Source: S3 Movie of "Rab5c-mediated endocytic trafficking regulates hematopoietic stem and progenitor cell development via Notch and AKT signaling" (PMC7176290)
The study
The authors alter Rab5c activity in zebrafish embryos, by morpholino knockdown, mutants and overexpressed Rab5c forms, and examine the production of hematopoietic stem and progenitor cells (HSPCs). These arise from endothelial cells in the ventral wall of the dorsal aorta through endothelial-to-hematopoietic transition (EHT).

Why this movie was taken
It is the control (control morpholino, labelled "Control") for a matching time-lapse of a rab5c morphant. The line appears to be Tg(kdrl:mCherry/cmyb:GFP), inferred from the text: red marks kdrl+ endothelial cells, green marks cmyb+ cells, and yellow is overlap; kdrl+cmyb+ cells are counted as definitive hematopoietic precursors. Single panel, 60 frames. The printed clock runs from 00:00 to 08:00, probably hours:minutes (about 8 min per frame); units and embryo age at the start are not stated. White arrows were added by the authors and are not explained in the caption. Scale bar 100 µm.

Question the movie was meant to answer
How do kdrl+cmyb+ cells behave over time in a control embryo?

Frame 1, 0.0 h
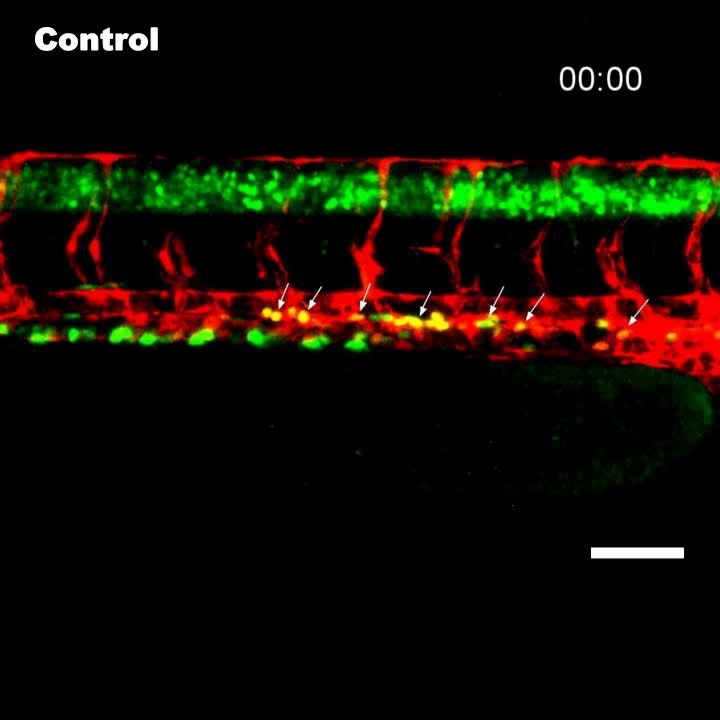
The trunk's main artery, the dorsal aorta, is already producing blood stem cell precursors in this control embryo. It runs beneath the unlabelled notochord, with the cardinal vein below it. kdrl:mCherry outlines both, along with the intersegmental vessels, which already reach the dorsal longitudinal vessel, so the trunk circulation is largely laid out. The vessels broaden into a plexus near the end of the yolk extension, which puts the tail on that side.

In other zebrafish work, hemogenic endothelial cells in the aortic floor switch on cmyb, bend and round up, then leave singly into the space between artery and vein, enter the vein and seed the caudal hematopoietic tissue. Lingering mCherry keeps their endothelial origin visible after cmyb:GFP rises. Rab5c, which directs early endosomal traffic, could affect this by changing how long signalling receptors persist; this embryo sets the normal baseline.

Several kdrl+cmyb+ cells, most of the arrowed ones, lie along the aortic floor. Some are flat and others round, a mixture that suggests unsynchronised EHT, though one frame cannot show emergence. The GFP in the neural tube is neural cmyb expression. The bright GFP+ cells with little mCherry below the vessels are probably pronephric, so neither should be counted as precursors.

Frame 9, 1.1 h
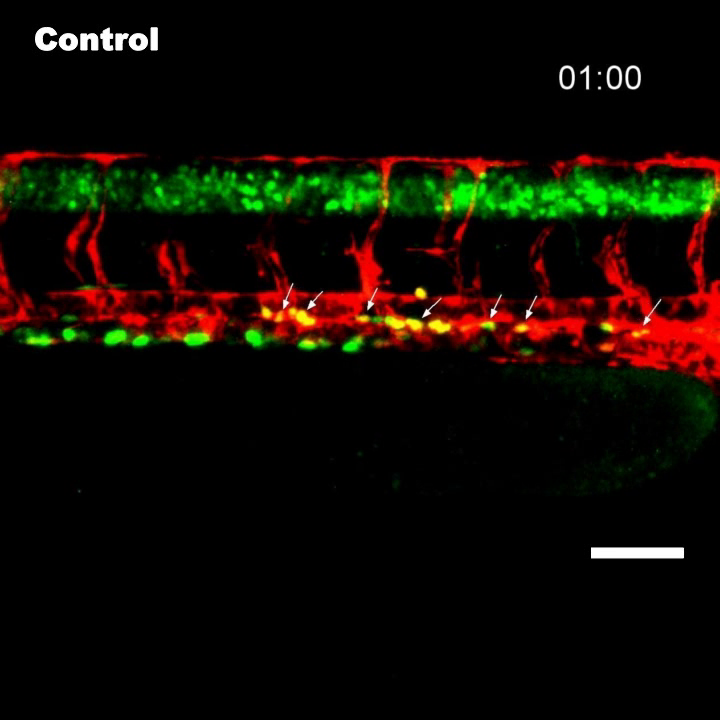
One kdrl+cmyb+ cell has left the cluster on the aortic floor, so at least some cells here can detach and move. It probed first: it reached dorsally at 0.1 h, drew back by 0.3 h, then stretched again at 0.5 h. It was free by 0.7 h and had rounded up level with the aortic roof by 0.9-1.1 h. The final trip covered roughly 30 µm in about 25 minutes.

This is opposite to the ventral exit expected of EHT. The cell has probably crawled along the aorta's side wall or through its lumen, since a freely floating cell would be swept away by flow. The projection hides depth, so it could also lie outside the vessel. A motile blood cell, such as a myeloid cell, is possible too.

A neighbouring arrowed cell nearer the tail briefly extended ventrally and now looks more compact, perhaps from an exit attempt or partial departure. Most other precursors only shifted slightly, which supports unsynchronised behaviour. The vessels are unchanged, so these are individual cell movements.

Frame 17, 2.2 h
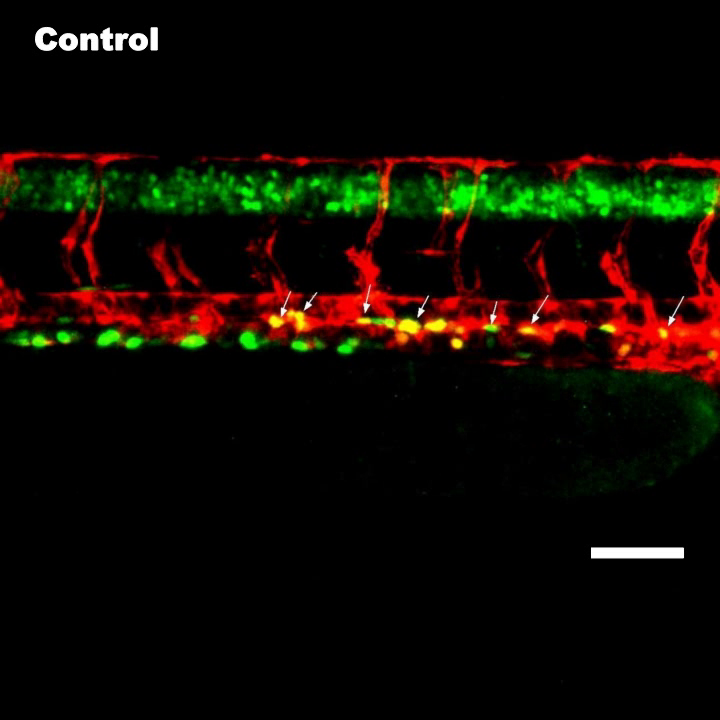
The cell that had climbed to the aortic roof came back, so its dorsal trip was an excursion. It stretched toward the aortic floor at 1.2 h and rejoined the kdrl+cmyb+ cluster by 1.4 h. Directed movement there and back argues for active crawling over passive drift.

A kdrl+cmyb+ cell then left the cluster's tailward end ventrally. It elongated downward at 1.8 h, had rounded up separately by 1.9 h, and now lies about 20 µm below the floor, toward the vein. This is the direction expected of EHT. Because the cells overlapped, it could be the returning wanderer or its neighbour. Crawling does not decide its identity: newly emerged precursors also migrate in an amoeboid way beneath the aorta (PMC6105311), as would a roaming myeloid cell. Whether it has entered the vein is unresolved.

Nearer the tail, the arrowed precursor moved roughly 25 µm tailward, mostly between 1.1 and 1.4 h. A dimmer double-positive cell lying well below the floor elongated at 1.2 h and then crawled about 35 µm tailward. Most other precursors held their places, so movements remain individual.

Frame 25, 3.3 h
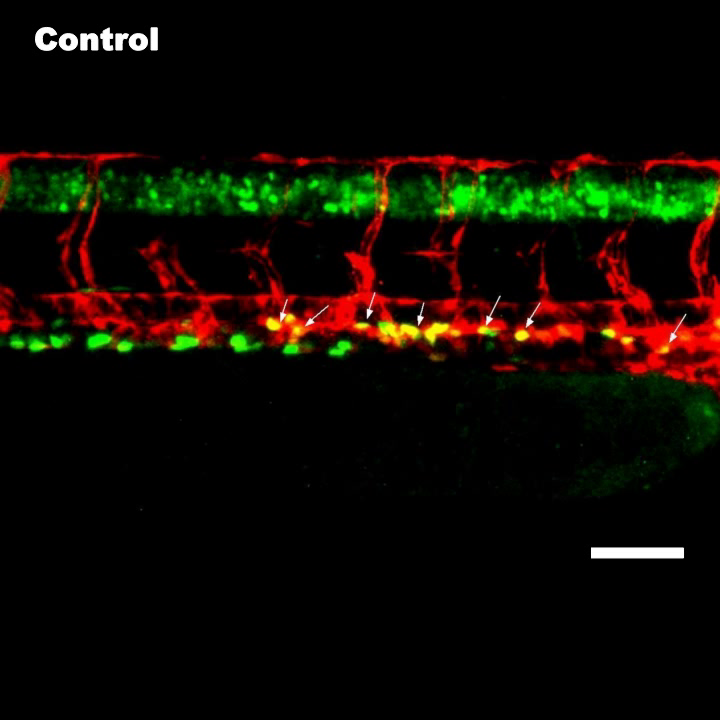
More precursors on the aortic floor are now changing shape one by one, closer to the EHT sequence than the earlier wanderer's behaviour. The arrowed kdrl+cmyb+ cell second from the head stretched ventrally around 2.3-2.8 h, and its signal now lies lower and fainter. In the cluster, the tailward cell bent from flat to wedge-shaped from 2.7 h and points toward the vein, still attached. Nearer the tail, an arrowed cell rounded up at 2.4 h, flattened again at 2.7-2.9 h and is round once more from 3.0 h, so rounding is reversible here. Such bending and rounding probably reflects actomyosin contraction while neighbours stay joined.

The rounded cell that had exited is probably still present: at 2.4-2.6 h it spread headward and ventrally, and a dimmer cell settled about 15 µm deeper and 20-25 µm headward. Crawling out of the focal range would dim it; replacement by another cell is less likely.

The dimmer double-positive cell near the tail climbed about 13 µm to the floor by 2.6 h, so lying on the floor does not prove that a cell originated there.

The GFP+ cells below slid roughly 8-10 µm headward past the aortic precursors, which fits the collective headward migration known in pronephric epithelium (PMC3399848) and supports that identity.

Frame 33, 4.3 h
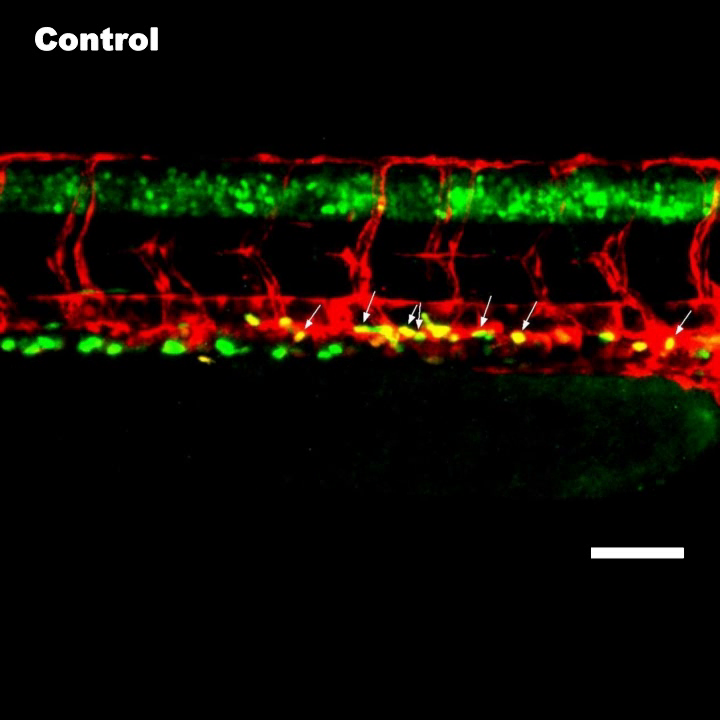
The kdrl+cmyb+ precursors are reshaping and separating individually. The arrowed cell second from the head stayed stretched toward the vein until 3.9 h, appearing two-lobed. By 04:00 on the movie's clock it was becoming one compact cell just below the aortic floor, and its lower lobe was gone by 4.2 h. It probably pulled itself together after leaving the wall, as in late EHT, though a retracted process or a departing second cell would look the same.

Its round headward neighbour crept about 20 µm headward along the floor, farther than the 11-14 µm slide of the pronephric cells, so it was probably crawling and not simply carried with them. In the cluster, the ventral wedge withdrew by 3.7 h, and from 3.8 h a strongly GFP+ process grew dorsally from almost the same place. One cell may have abandoned a ventral attempt and reached the other way, though overlap prevents certainty. Two cells at the headward side now carry separate arrows; loosening contacts or a division could explain this.

The dim cell below stayed put, suggesting it is lodged outside flow. An elongated double-positive cell entered from the headward side beneath the pronephric cells; its origin is unknown, and a roaming blood cell is possible.

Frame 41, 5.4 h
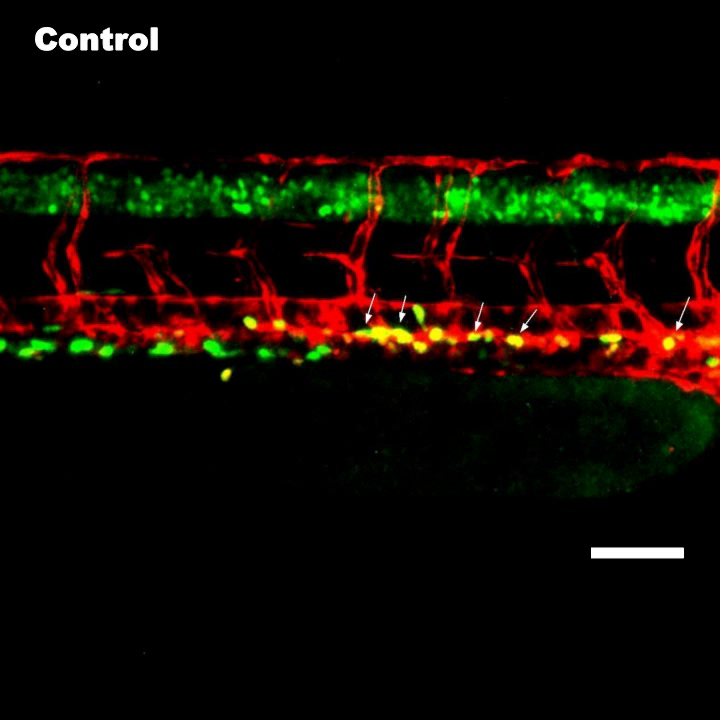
One precursor has probably completed its departure from the aortic floor. The compact kdrl+cmyb+ cell just below the floor near the head lost its bright signal between 4.6 and 4.8 h, leaving only faint fluorescence, which supports late EHT. Entry into the vein and washout would explain such speed, but movement out of focus or death are possible. A dim double-positive spot seen deeper from about 5.0-5.2 h might be the same cell.

In the cluster, the GFP+ process that was already growing dorsally became a cell body lying about 20 µm above the floor by 4.9-5.0 h, which then stayed there. This repeats the earlier excursion and should not be counted as an exit. Beneath the cluster, the long-lodged dim cell disappeared at 5.0 h just as an elongated double-positive cell appeared about 12 µm above its place, which then rounded up against the cluster. The lodged cell has probably crawled back, so a ventral exit is not always final; a new cell stretching down from the cluster is the alternative.

The double-positive cell beneath the pronephros moved about 35 µm ventrally and tailward between 4.3 and 4.9 h, rounded, then drifted partway back. Pronephric cells continued headward, so this cell migrates independently, probably as a myeloid cell. Nearer the tail, an unarrowed precursor moved roughly 30 µm headward to its neighbour between 4.8 and 5.0 h.

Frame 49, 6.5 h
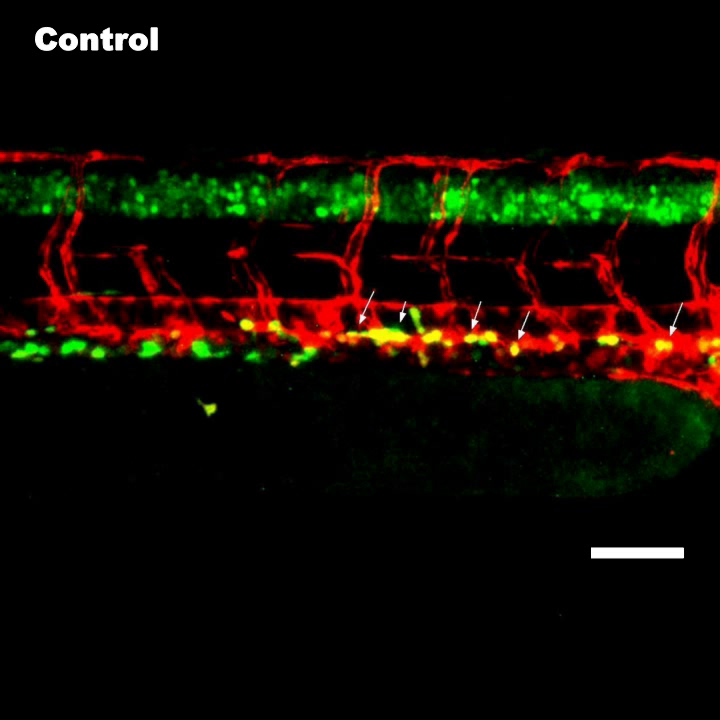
Precursors leave the aortic floor and in some cases come back. The arrowed kdrl+cmyb+ body second from the tail stretched toward the vein from 5.7 h and separated into two at about 6.0 h. One part moved roughly 20 µm headward along the floor and joined the pair tailward of the cluster. The other detached and lay about 25 µm below the floor at 6.1-6.2 h, then climbed until only about 10 µm below it. The stretched body had the area of about two cells, so two overlapping cells or a recent division fits better than one cell; in other zebrafish work some cells divide during EHT (PMC6105311). The climb back shows that stretching and detaching need not mean release.

Farther tailward, the precursor that had joined its flat neighbour at 5.0 h left it ventrally. It was separate by 5.6 h and round about 22 µm below the floor until 6.0 h. It then sank to the vein's ventral wall, shrank and faded by 6.2-6.5 h, probably by leaving focus or entering flow.

In the cluster, the dorsal GFP+ cell has thinned into a stalk reaching toward the floor, and the cell beneath the cluster now extends ventrally, so contacts there are still being remodelled.

The roaming double-positive cell was round until 5.8 h, then travelled roughly 30-35 µm ventrally over the yolk and grew branched processes. This strengthens the myeloid interpretation, probably a macrophage, and shows that double labelling alone does not identify a stem cell precursor.

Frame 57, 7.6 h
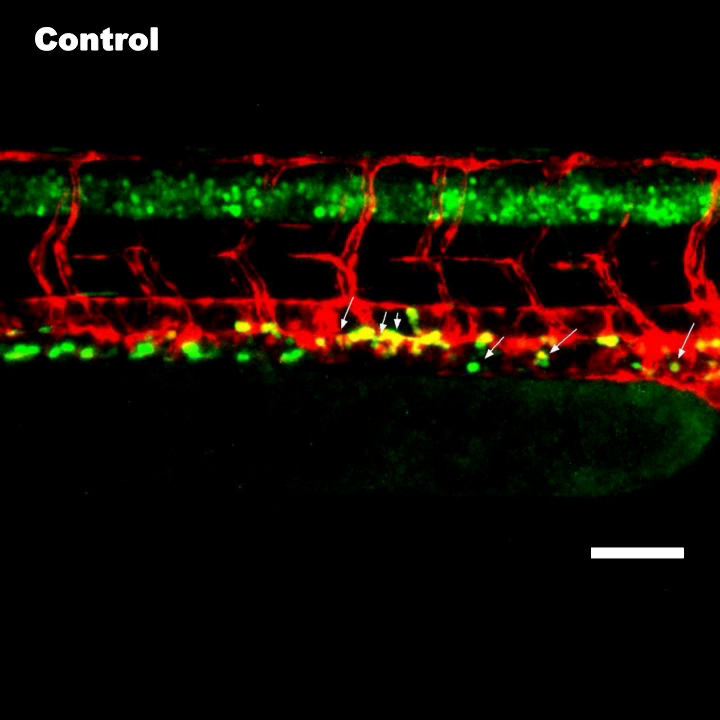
At least two precursors now leave the aortic floor toward the vein. The clearer is one of the paired kdrl+cmyb+ cells just tailward of the cluster, which stretched ventrally from 6.8 h and was round and separate by 7.1 h. It now lies about 30 µm below its partner, which stayed in place. Near the tail, the arrowed two-lobed floor cell lost its position between 6.5 and 6.9 h. A strand stretched toward the vein at 6.6 h, and a GFP+ cell appeared roughly 23 µm deeper at 6.9 h, probably part or all of the same body. Both cells linger for over half an hour, so they are probably held in tissue or against a vessel wall, not circulating. The first shows almost no mCherry once clear of the aorta, so its double-positive look on the floor may have come largely from overlap; fading kdrl expression is possible too.

The compact precursor between them returned fully to the floor by 6.6 h. From 7.1 to 7.5 h it crawled about 30 µm tailward to another floor precursor, then stretched ventrally. A two-toned body, double-positive above and mainly GFP+ below, now lies just under the floor there. The cluster's dorsal cell stays put.

The presumed macrophage crawled back beneath the pronephros, rounded at 7.2 h, then faded from view.

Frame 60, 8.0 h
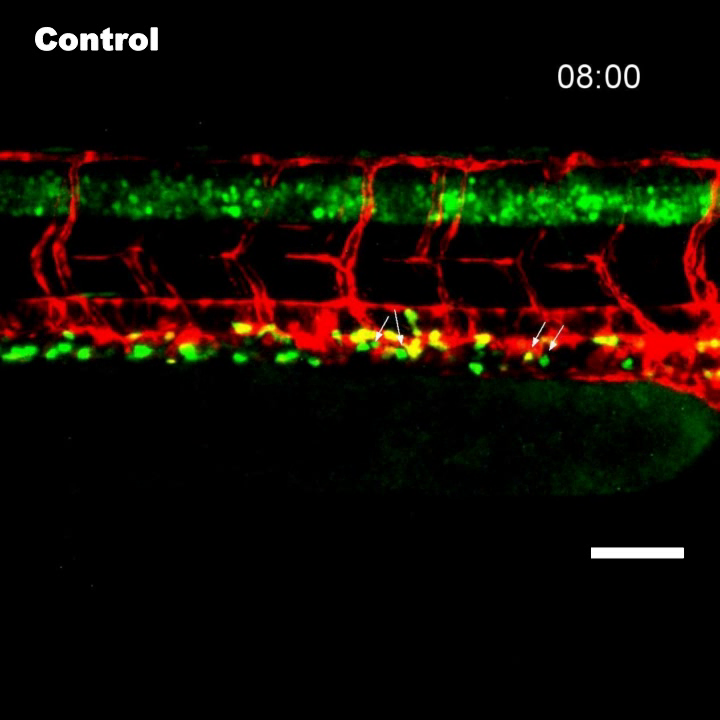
The cluster on the aortic floor now puts out two more cells toward the vein, after hours of internal reshaping. From 7.7 h, two arrowed, strongly GFP+ cells bulge from its underside. By 8.0 h they are rounded and lie roughly 10-20 µm below the floor, while a neighbouring kdrl+cmyb+ cell stretches ventrally. The rounded cells may still be attached, and since other cells here have gone back after moving ventrally, their release is not yet certain. Their weak mCherry resembles that of the leaver tailward of the cluster, but overlap with the aortic wall could have made them look more double-positive before.

Farther tailward, the two-toned body of the last note resolves by 7.9-8.0 h into two cells about 17 µm apart, one double-positive and one mainly GFP+. Unequal mCherry favours two overlapping cells over a division.

The earlier leaver tailward of the cluster stays lodged below the floor, and the cluster's dorsal cell stays above it. The deep cell near the tail is lost by 8.0 h, so its fate is unknown.

Over eight hours, precursors here reshape and leave asynchronously, some return, and others remain in the floor.

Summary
The aortic floor carries blood stem cell precursors in this control embryo, and individual kdrl+cmyb+ cells reshape, leave or come back at different times. In other zebrafish work, hemogenic endothelium bends toward the sub-aortic space by actomyosin contraction, stays joined to its neighbours until late, then crawls after release (PMC6105311). Here, precursors line the floor at 0 h. One cell rounded up below it by 1.9 h, settled deeper by 2.7 h, and probably crawled back to the cluster at 5.0 h. A precursor nearer the head stretched ventrally from 2.3 h, compacted below the floor by about 4.1 h and lost its bright signal at 4.6-4.8 h, probably by leaving. Near the tail, a cell left the floor by 5.6 h, sank to the vein's ventral wall and faded by 6.2-6.5 h. Another detached about 25 µm at 6.1 h, then returned to the floor by 6.6 h. Further cells rounded up below the floor between 6.5 and 7.1 h, and the cluster put out two more from 7.7 h. One cell climbed dorsally and returned by 1.4 h, and another grew dorsally from 3.8 h and stayed. Many precursors remained in the floor at 8.0 h. The aorta persisted throughout, so these releases did not visibly disrupt the vessel.

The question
Partly answered. Control kdrl+cmyb+ cells persist along the aortic floor for hours, then stretch, round up and move toward the vein out of step, and these steps are sometimes reversed. The clearest sequence is the separation just tailward of the cluster at 6.8-7.1 h, whose cell is still below the floor at 8.0 h. The head-side cell (2.3-4.8 h), the tail cell (5.4-6.5 h) and the budding cluster (7.7-8.0 h) support it. Because at least one cell detached and went back, a round cell below the floor at one time point is not proof of release. New cmyb activation in endothelium, entry into the vein, seeding of the tail and later blood fate are not shown. Overlapping cells in projection limit tracking and counting, and one control embryo cannot reveal what Rab5c does.

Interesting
1. The double-positive population is probably mixed. One kdrl+cmyb+ cell roamed over the yolk and grew branches (4.3-7.2 h), and another climbed to the floor from below by 2.6 h, whereas several ventral leavers looked mainly GFP+. The first is probably a macrophage (fairly confident); macrophages can take up fluorescent material from blood stem cells in the tail niche (PMC9524573), which might contribute to a double label (speculative). The GFP+ leavers may reflect fading kdrl expression or lost overlap with the aorta (uncertain). Macrophage reporters, photoconversion and single optical sections would separate these cases.

2. The GFP+ cells below the vessels moved steadily headward, roughly 45-65 µm relative to neighbouring intersegmental vessels, or about 6-7 µm per hour on average. This matches the normal rate of collective pronephric migration (PMC3399848; movement confident, identity probable). The same row persists in the matching morphant movie, where few double-positive cells line the floor, so it should be kept out of precursor counts. It might also drag or deform tissue around the precursors (speculative). A cdh17 reporter and blocking tubule migration would test this.

3. Endothelial sprouts lengthened along the horizontal midline of the trunk, from one short branch at 0 h to several by 6.5 h. They are probably parachordal cells from secondary venous sprouting, which are lymphatic precursors at the horizontal myoseptum (PMC8205915; moderately confident). Prox1 or lyve1b reporters and Vegfc inhibition would test this, and comparing sprouts in the morphant would show whether Rab5c affects endothelium beyond EHT.

